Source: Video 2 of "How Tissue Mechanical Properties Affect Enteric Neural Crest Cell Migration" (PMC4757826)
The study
The authors measure the stiffness and collagen content of embryonic chick and mouse gut, and test how enteric neural crest cells, the precursors of the gut's nervous system, behave on soft 2D substrates and in 3D collagen gels of different stiffness and porosity.

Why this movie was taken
It is a low-magnification time-lapse view of the 3D assay. A dissected embryonic chick gut, with mesentery removed, is embedded whole in a collagen I gel with culture medium and GDNF, a known chemoattractant for these cells. Single greyscale panel, transmitted light, no fluorescent marker, so cell identity cannot be read from the image. Assays were kept at 37.5 °C. The methods give 1 image/min for time-lapses in general; the interval, exact age, gel stiffness and GDNF dose for this file are not stated. No clock, scale bar or labels; gut regions and rostro-caudal orientation are not marked.

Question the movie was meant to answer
Do cells leave the gut and enter the surrounding gel, and if so, where along its length and when?

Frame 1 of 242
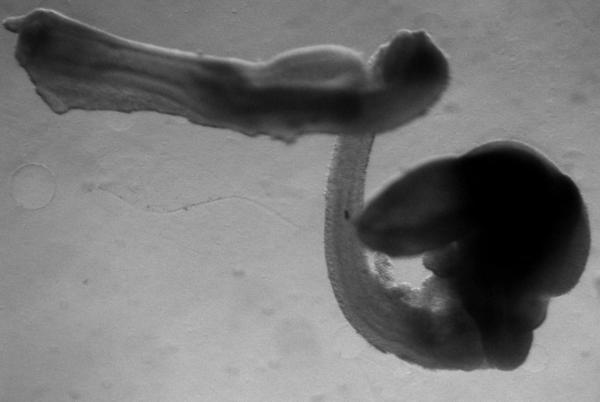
A whole embryonic chick gut lies in collagen I gel, an organ still being colonised by the precursors of its own nervous system. Its wall normally has an inner epithelium, surrounding mesenchyme that forms smooth muscle and connective tissue, and an outer mesothelium. In the embryo, mostly vagal enteric neural crest cells enter the foregut and advance caudally through the mesenchyme, proliferating as they go; sacral crest contributes later to the hindgut. Mesenchymal GDNF, acting through the receptor RET and its co-receptor GFRα1, promotes their survival, proliferation and migration. Here GDNF is also present outside the gut, so the assay asks whether cells will cross the organ's surface and push through the pores of a collagen network.

The explant appears largely intact: a slender, translucent tube, probably midgut, connects a thick, opaque lobed mass, perhaps stomach and adjoining foregut, to a broader segment with rounded outgrowths that may be caeca and hindgut. No outgrowth is obvious yet, since the gel beside the tissue is nearly free of cells. The slender tube already has a finely serrated margin, which could be surface cells or cells beginning to protrude, so it is the baseline for judging later emigration. Without a marker, any emerging cell could be neural crest, mesenchymal or mesothelial.

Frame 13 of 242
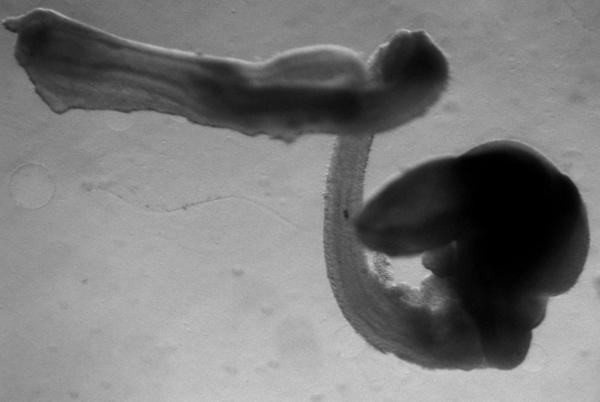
The gut has not yet sent visible cells out into the gel. The collagen beside the slender tube and the lobed mass remains as empty as at the start, and the tube's serrated margin has not clearly lengthened. If this file follows the general one-image-per-minute setting, only about 12 minutes have passed. Enteric neural crest cells typically advance through gut at tens of micrometres per hour, so even actively migrating cells would have covered less than a cell length or so. A lag is also plausible because a cell leaving the wall must cross the mesothelium and its basement membrane, then grip collagen fibres and squeeze between them. GDNF needs time to diffuse inward too.

The tube also shows no clear travelling constriction, so there is no evidence here of smooth-muscle contraction, though brief contractions between images could be missed. The wall keeps its shape, with no obvious swelling or collapse.

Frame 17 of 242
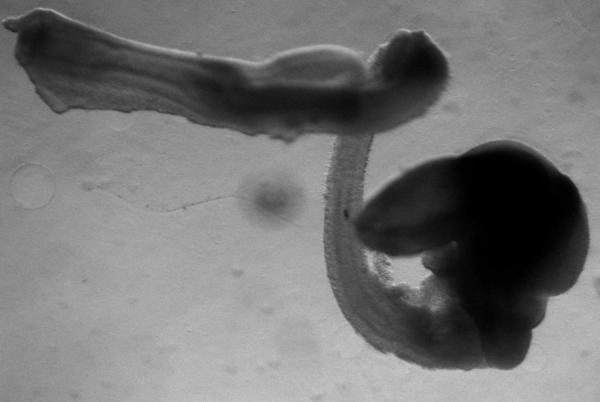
The gut still has not released visible cells into the collagen. The tube's serrated margin keeps the same fine teeth, and the gel beside it and around the lobed mass stays clear, so any cells moving through the mesenchyme remain hidden inside the wall. Four image intervals, about four minutes at the general setting, would allow only a few micrometres of crest-cell migration, so this lack of outgrowth says nothing yet about whether GDNF or the gel can draw cells out.

The diffuse dark patch beside the tube should not be read as emigration: it appears whole within one interval, away from the gut and with no trail from its wall, then barely moves. It is out of focus, probably debris or a droplet above the gel. The tube's calibre and curvature also hold steady, giving no sign of a contraction that could push tissue outward.

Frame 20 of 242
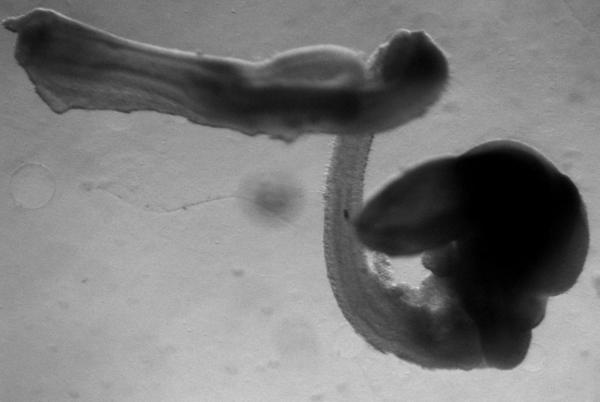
The gut still holds its cells within its wall, with no visible outgrowth over these three intervals. The slender tube keeps its fine teeth at about the same length, the large lobed mass keeps its outline, and no separate cells appear in the collagen beside either. Any crest cells moving through the mesenchyme, or starting to breach the mesothelium, remain hidden by the thickness and opacity of the tissue.

The rounded, dense end of the broad segment also has a faintly bristly margin. These projections could be cells or cell processes starting to grip collagen, or simply a rough, cut or loosened surface. They have not lengthened beyond the variation between neighbouring images, so they mark a place to watch rather than emigration. Steady calibre and bends again give no sign of contraction, and such a short, quiet stretch cannot tell slow invasion from none.

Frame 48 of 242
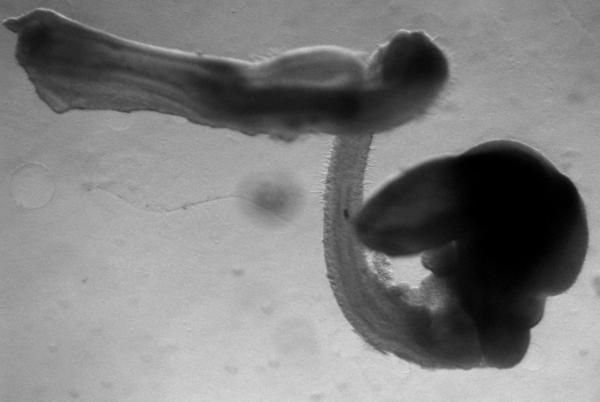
The gut has begun to extend cells or cell processes into the collagen, the first convincing outgrowth. Along the slender tube nearest the broad segment, the short teeth lengthen gradually into fine spikes on both sides, clearer from about frame 34. The bristles at the broad segment's rounded end also become more distinct, and a few appear beside its neighbouring bulge. Most look still attached to the wall, so this is probably leading protrusions gripping and pulling on fibres, before whole cells follow. Some spikes could instead be collagen drawn taut by that traction.

The spikes stand nearly perpendicular to the wall, which would fit an outward GDNF cue if the gut depletes the factor locally, or simply the easiest path away from crowded tissue. The lower tube changes less and the lobed mass stays smooth, so permissiveness differs by region, perhaps through crest-cell density, wall barrier or age-related competence. Mesenchymal or mesothelial cells remain possible sources.

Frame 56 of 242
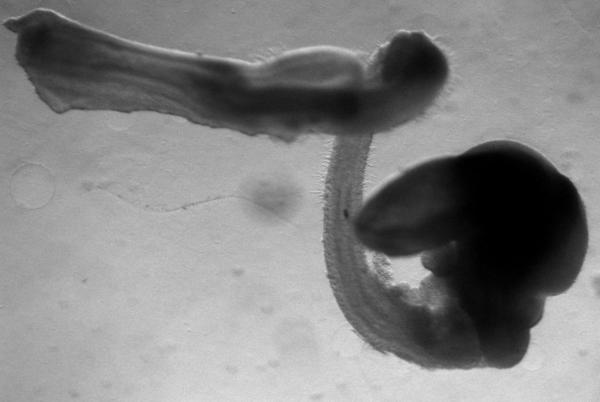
The gut keeps extending protrusions into the collagen from the places that had already started. On the slender tube next to the broad segment, the spikes on both sides are slightly longer and more distinct, and the bristles on the broad segment's rounded end and neighbouring bulge also stand out a little more. The gain is gradual and small, as expected if cells repeatedly extend, grip fibres and pull rather than being squeezed out by tissue pressure. The tube's calibre stays steady, which also argues against squeezing.

The spikes still look rooted in the wall, with no clearly detached cell beyond them, so complete emigration is not yet shown. The lower tube has only short teeth and the lobed mass remains smooth, so the regional difference persists. If the tube is 200–300 µm wide, a guess for embryonic chick midgut, and images are one minute apart, the longest spikes have advanced at very roughly 55–85 µm per hour since about frame 20. Crest cells migrating inside mouse gut average about 64 µm per hour near the wavefront (PMC4101823), so whole elongated cells could do this as well as thin processes.

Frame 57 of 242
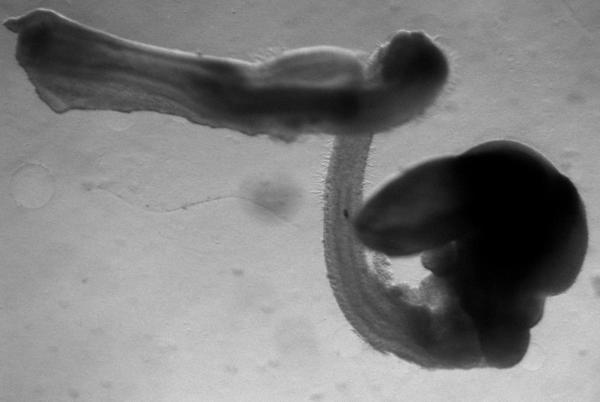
The gut did not visibly change over this single interval, so the outgrowth is neither accelerating nor retracting. The spikes on the slender tube next to the broad segment and the bristles on that segment's rounded end keep their length and position, and still look rooted in the wall. Their persistence fits protrusions anchored to collagen, although taut fibres would look equally stable, and one interval is too short to show slow net advance.

The large lobed mass also holds its outline, apart from slight differences no greater than image-to-image variation, so there is no convincing contraction. Its edge remains smooth against the gel. If this is stomach, its wall should already contain crest cells, since vagal crest colonises the foregut first. The lack of outgrowth would then point to a thicker barrier, deeper-lying cells or weaker responsiveness to GDNF rather than absence of crest, but this unlabelled view cannot decide.

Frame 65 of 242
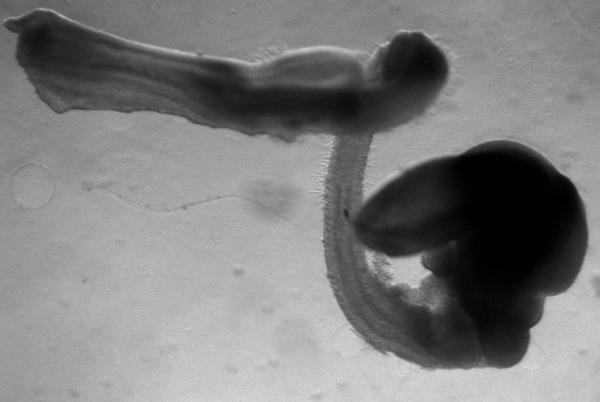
The gut continues its slow, stepwise invasion of the collagen, with growth still concentrated where it began. On the slender tube next to the broad segment, the longest spikes reach slightly farther on both sides, and the bristles on the broad segment's rounded end and neighbouring bulge stand out a little more. Neighbouring spikes differ in length, which suggests that each cell or small group advances on its own, probably as its tip finds passable pores and firm fibres, rather than the wall moving out as a sheet.

The spikes mostly remain joined to the wall, so cells may be following one another along shared tracks, as crest cells do in chains within the gut, but single cells are not resolved here. The lower tube still bears only short teeth. The tapered lobe of the opaque mass shows no new projections: the faint specks at its margin were there from the first frame, so this surface gives no sign of outgrowth yet.

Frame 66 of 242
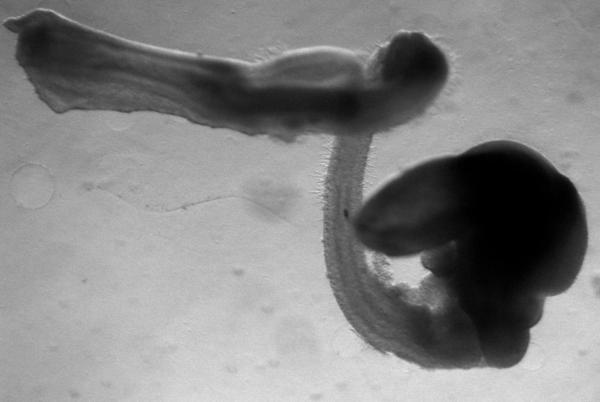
The gut did not visibly advance over this single interval. The spikes on the slender tube next to the broad segment, and the bristles on that segment's rounded end and neighbouring bulge, stay at the same reach and still look joined to the wall. Invasion through collagen is probably limited by how fast each tip can find a pore, grip fibres and pull, so one interval without measurable gain fits slow net movement and does not show that outgrowth has stalled.

The opaque lobed mass also keeps its outline and folds, with no sign of a contraction or of tissue being pushed into the gel. Its surface, including the tapered lobe that lies close to the spiked tube, still lacks outgrowth. Cells could be moving inside the wall, but the tissue is too dense to reveal them.

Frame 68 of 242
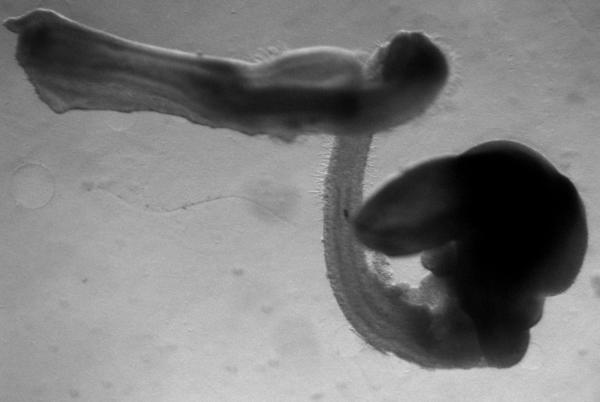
The gut did not visibly advance into the collagen over these two intervals. The spikes on the slender tube next to the broad segment, and the bristles on that segment's rounded end and neighbouring bulge, hold their reach and stay joined to the wall. The opaque mass keeps its outline, with no contraction and no confirmed outgrowth, so its slight shading differences carry no biological meaning.

What the pause does show is how confined the outgrowth is. The long shaft of the broad segment, out to its cut end, remains bare although it lies in the same gel and medium. If that shaft is hindgut, vagal crest may not yet have reached it, and the spikes would then mark gut that already holds crest cells near its surface. That is a guess: the orientation is unmarked, and a regional difference in the wall or in mesenchymal cell motility could give the same pattern.

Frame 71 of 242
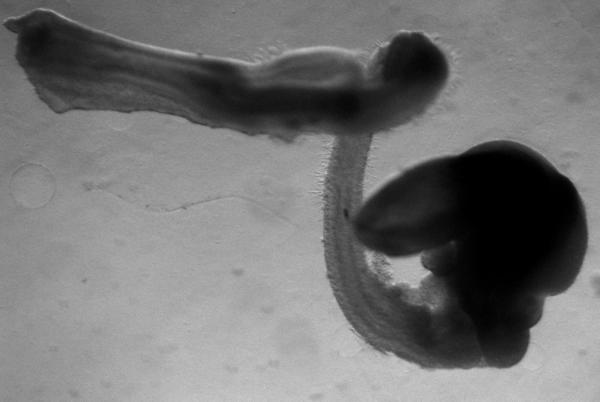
The gut did not measurably extend its outgrowth over these three intervals. The spikes on the slender tube next to the broad segment, the bristles on that segment's rounded end, and the small tuft where its neighbouring bulge meets the bare shaft all keep their reach and stay joined to the wall. Holding ground without retracting fits protrusions that remain anchored in collagen between slow advances, though taut fibres would look the same. The opaque mass keeps its outline and folds, so there is still no sign of contraction or of cells leaving it.

The diffuse patch in the gel beside the tube is now almost gone, for the second time: it had faded by about frame 41, then returned whole within a frame or two. Migrating cells embedded in collagen would not vanish and reappear like that, so this strengthens the earlier reading of an out-of-focus droplet or debris. The outgrowth still consists only of projections attached to the gut, with no cell clearly detached.

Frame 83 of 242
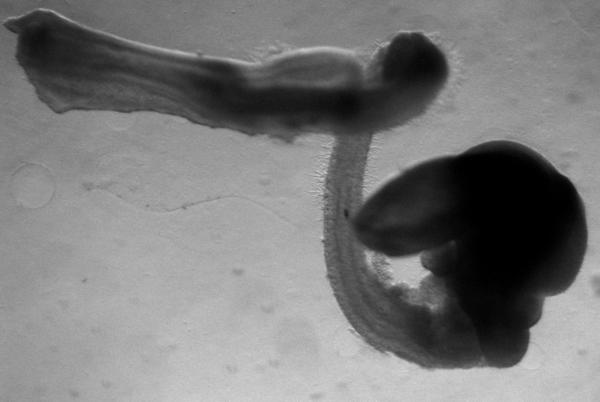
The gut keeps advancing slowly into the collagen, now on the broad segment and the slender tube alike. Over these twelve intervals the fringe on the rounded end reaches slightly farther and looks looser, the tuft where the neighbouring bulge meets the bare shaft thickens, and a few projections appear in the cleft between bulge and rounded end. The spikes on the adjacent tube lengthen and crowd together at least as much. The change builds gradually without retraction, as expected if tips repeatedly grip fibres and pull, so the earlier still stretches were probably too short to show net movement.

If the rounded end and bulge are caecal buds, they are a plausible source: in the gut, caecal mesenchyme expresses more GDNF than the adjacent hindgut (PMC12756466). Yet that internal GDNF should also tend to retain crest cells, so emigration would imply that the gel's cue competes successfully, or that the cells are mesenchymal.

Some outer projections no longer clearly trace back to the wall, but detachment cannot be resolved. The tube's outer bend also sends out its first isolated projections. The opaque mass and most of the shaft remain smooth.

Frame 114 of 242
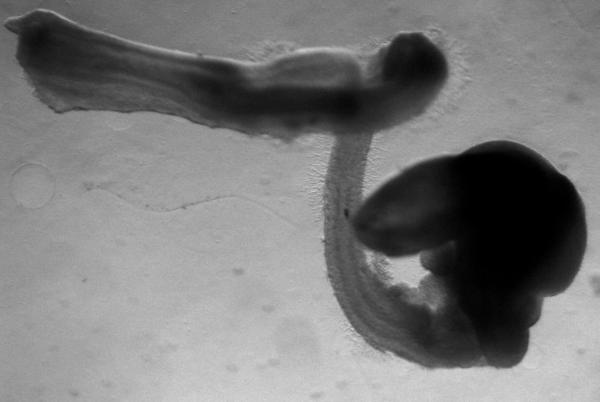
The gut is now steadily invading the collagen, and this interval gives the clearest net advance so far. The fringe around the broad segment's rounded end widens into a radial halo, the tuft beside its neighbouring bulge spreads, and the spikes on both sides of the adjacent tube lengthen. The gain builds gradually, with no burst or retraction, and the tube keeps its calibre, so cells are probably crawling out by traction rather than being squeezed. Some outer parts of the halo look separate from the wall, which makes taut collagen alone less likely, although single cell bodies remain unresolved.

New exit sites also open. The tube's outer bend grows a granular fringe about a quarter of a tube width deep, the lower edge of the broad segment beside the tube junction begins to send out projections, and the shaft's cut end bears its first short spikes. The middle of the tube, between the junction and the bend, stays nearly bare. Outgrowth therefore does not simply decline with distance from the broad segment, as it might if it only marked the crest's advancing front; local gaps in the wall or patches of motile cells, crest or mesenchymal, fit better. The opaque mass and most of the shaft remain smooth.

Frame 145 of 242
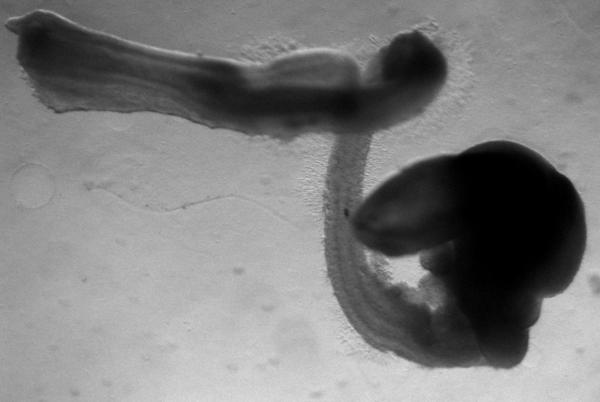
The gut keeps releasing what are now probably whole cells into the collagen, and the outgrowth is changing from attached spikes into a looser, granular zone. Around the broad segment's rounded end the halo's outer rim moves farther out. The neighbouring tuft spreads outward and a little along the shaft, the fringe on the adjacent tube widens, and cells now emerge along the broad segment's lower edge into the corner beside the tube. Many outer grains are no longer clearly joined to the wall, which weakens the taut-fibre explanation, although single tracks are not resolved. If the tube is 200–300 µm wide, the rim advances at roughly 65–95 µm per hour at one image per minute, high but within the range recorded for crest cells in mouse gut (PMC4101823), so the pace does not settle the interval.

The gel itself is probably being pulled. Specks embedded beyond the opaque mass and below the tube have crept toward the explant by up to about a sixth of a tube width since the start. In mouse explants, beads in collagen move toward invading crest cells because the cells pull on the fibres (PMC12876838). Here the creep began before outgrowth was obvious, so wall cells or shrinkage of the gel may contribute.

The fringes on the outer bend and cut end become denser, while the rounded end loses some of its angular outline. The opaque mass and most of the shaft show no clear outgrowth.

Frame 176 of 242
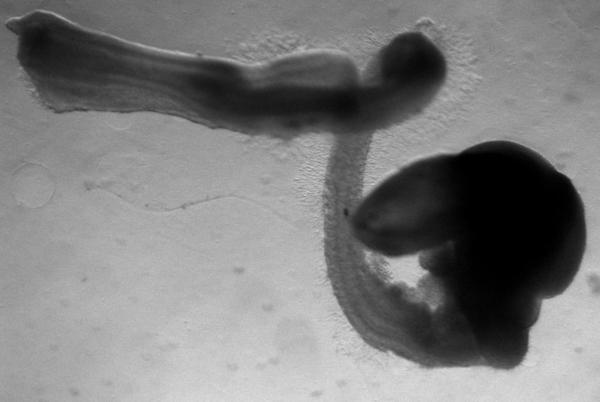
The gut keeps feeding the invasion of the collagen, and the leading cells, probably, are now spreading into looser order. Around the broad segment's rounded end the halo's rim moves out a little more and its outer grains sit farther apart. The tuft beside the neighbouring bulge extends outward and along the shaft, and the cleft between bulge and rounded end fills with granular outgrowth that begins to join the two zones. Along the broad segment's lower edge, cells now fill the corner beside the tube. The zone nearer the wall stays populated as the rim advances, which fits continued exit, division of emigrated cells, or both.

The tube's middle stretch, nearly bare until now, begins to grow a fringe between the older ones at the junction and the outer bend. The fringe at the shaft's cut end also lengthens slightly. Cutting probably exposes mesenchyme without its mesothelial cover, giving cells an easier exit. If this is hindgut, sacral crest is a possible source, but in chick it mostly waits in the nerve of Remak until about E8 (PMC10627514), so mesenchymal cells or vagal crest are at least as plausible without a marker.

The opaque mass shows at most a slight roughening of its small lower lobe, and the gut shows no clear contraction.

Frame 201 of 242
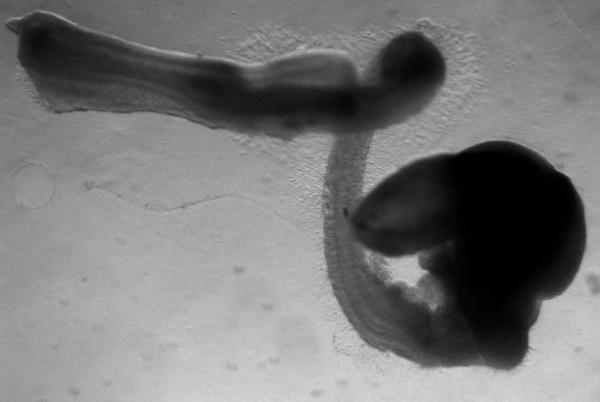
The gut keeps losing cells, probably, to the collagen, and even the opaque mass now seems to join in. Its small lower lobe, smooth until recently, bears a few short spikes on its outer side that persist through the later part of this interval. They resemble the first protrusions on the slender tube, so this region looks delayed rather than non-permissive, though the rest of the mass still shows no clear outgrowth. If it is foregut or stomach, its crest cells would be older and perhaps more settled into ganglia, or held behind thicker muscle; mesenchymal cells could equally be the source.

Elsewhere the spread is gradual. The halo around the broad segment's rounded end, the tuft beside its neighbouring bulge and the fringe on the adjacent tube each reach slightly farther, and all stay populated near the wall, fitting continued exit or division. The tube's middle stretch, among the last parts of the tube to start, keeps filling in, so a fringe now runs from the junction round to the outer bend; late regions seem able to follow the early ones. Outgrowth also spreads over the crest of the neighbouring bulge. The shaft's cut-end fringe gains little, and most of its flank stays bare, so regional differences persist despite the shared medium.

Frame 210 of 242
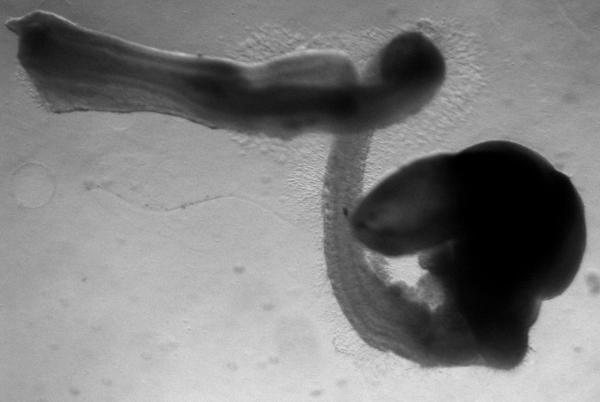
The gut keeps its established outgrowth and adds little to it over these nine intervals. The fringe on the slender tube beside the broad segment may be slightly wider, while the halo around the rounded end and the tuft near its neighbouring bulge change barely more than neighbouring images differ. The emigrated population stays spread through the gel without retracting, so its cells are probably still anchored to collagen and moving slowly.

The few short spikes on the opaque mass's small lower lobe persist in place. This strengthens the reading of late, local protrusion there, but they do not clearly lengthen and no cell is seen to detach. The rest of the mass remains smooth, and its slight shading changes are not a contraction.

The tube also keeps its calibre despite the fringe around it. The emigrants are therefore probably a small share of the wall's cells, or division is replacing them; the view cannot separate these.

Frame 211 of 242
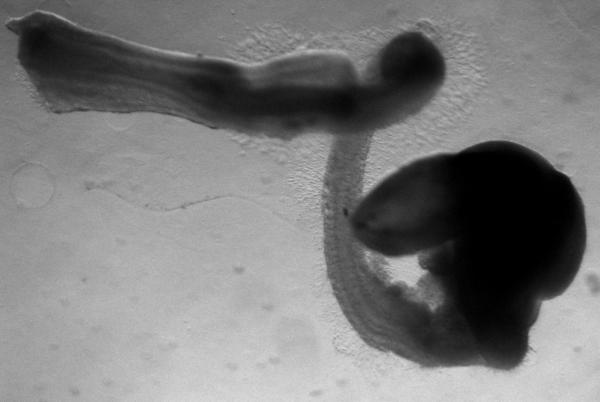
The gut did not visibly change over this single interval. The short spikes on the opaque mass's small lower lobe keep their position and reach, consistent with protrusions that stay anchored in collagen between slow advances, but no cell is seen to leave. The rest of the mass keeps a smooth outline with no contraction. The emigrated population around the broad segment and along the slender tube also holds its ground.

The tapered lobe offers a useful local comparison. It lies close to the tube's well-developed fringe, probably sharing much the same gel and GDNF supply, yet its own surface remains smooth. This makes gel conditions alone an unlikely explanation for where cells emerge, and points to differences within the gut, such as the surface barrier, how deep motile cells lie, or their responsiveness. The view cannot choose among these, nor show whether cells are moving inside the dense tissue.

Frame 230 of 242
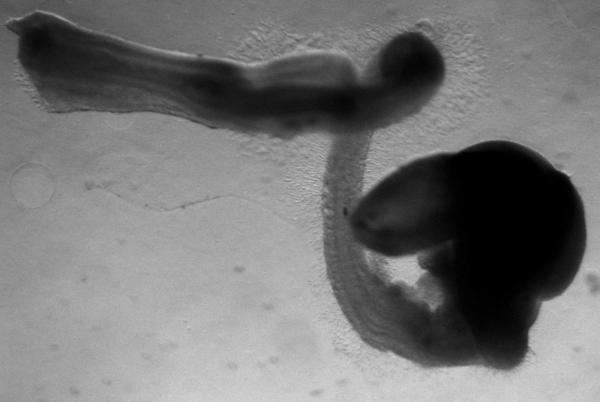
The gut's emigrated population keeps spreading, by a small but steady amount over these nineteen intervals. The halo around the broad segment's rounded end, the neighbouring tuft and the fringe on the slender tube all reach a little farther, with no retraction, and the zone near the wall stays populated. The pace is about what it was during earlier stretches, very roughly a tenth to a fifth of a tube width every twenty to forty frames depending on the region, so there is no sign yet that dispersal, loss of crowding or depletion of GDNF is slowing the leaders. Continued exit or division must be keeping the inner zone filled.

On the opaque mass's small lower lobe, the spikes look longer and more distinct, and fine bristles now show along its underside too, which supports slow, late protrusion there, though no cell clearly detaches. Higher on the mass, its shoulder is drawn into a small point, possibly where the surface sticks to the gel, but no cells are seen leaving it. The tapered lobe and the rest of the mass remain smooth, without clear contraction, so the regional difference in exit is still holding late in the recording.

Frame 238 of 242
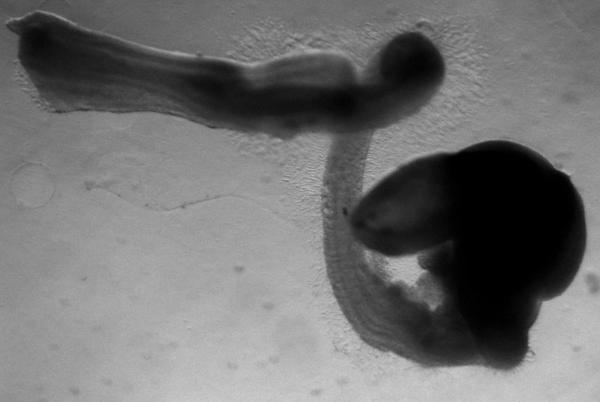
The gut did not measurably extend its outgrowth over these eight intervals. The halo around the broad segment's rounded end, the fringe on the adjacent tube and the short spikes on the opaque mass's small lower lobe all keep their reach, with differences no larger than those between neighbouring images. The absence of retraction fits cells still anchored in collagen, but the stretch is too short to tell slow advance from a true plateau.

The tube's inner bend, facing the opaque mass, borders a small gel-filled gap. Granular tissue lay along this edge from the first frame and may be mesentery left after dissection, so its presence alone is not emigration. But the gap is now about a third smaller than at the start and fine streaks cross its once smooth gel, so cells have probably entered it too, while the tapered lobe bordering the same gap stays smooth. Open gel is then not required for exit. Whether these cells come from the wall or from residual mesentery, and whether they are neural crest, remains unresolved without a marker.

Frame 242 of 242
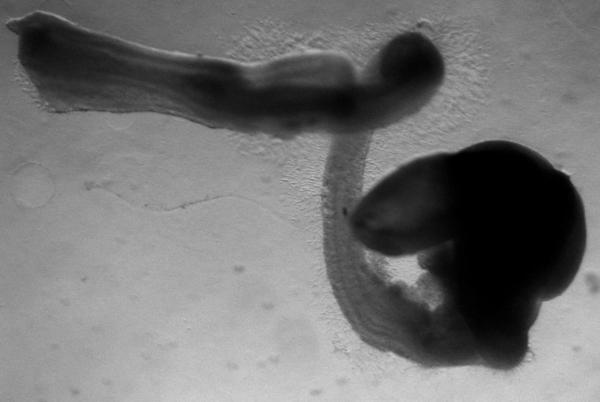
The gut did not measurably change over these last four intervals. The emigrated population around the broad segment and adjacent tube, and the short spikes on the opaque mass's small lower lobe, hold their reach, with no retraction or contraction.

The recording therefore ends with a gut that has probably released cells unevenly along its length: first and farthest from the broad segment's rounded end, neighbouring bulge and adjacent tube; next from the tube's outer bend, the broad segment's lower edge and, sparsely, the cut end; later still from the tube's middle; and barely from the opaque mass. Because regions in the same gel behave so differently, the timing probably depends on each region's surface barrier and supply of motile cells. In mouse midgut explants in collagen, added GDNF increases how far cells migrate out (PMC12876838), but this movie cannot show that GDNF caused the exit, since there is no GDNF-free gut, or that the emigrants are neural crest.

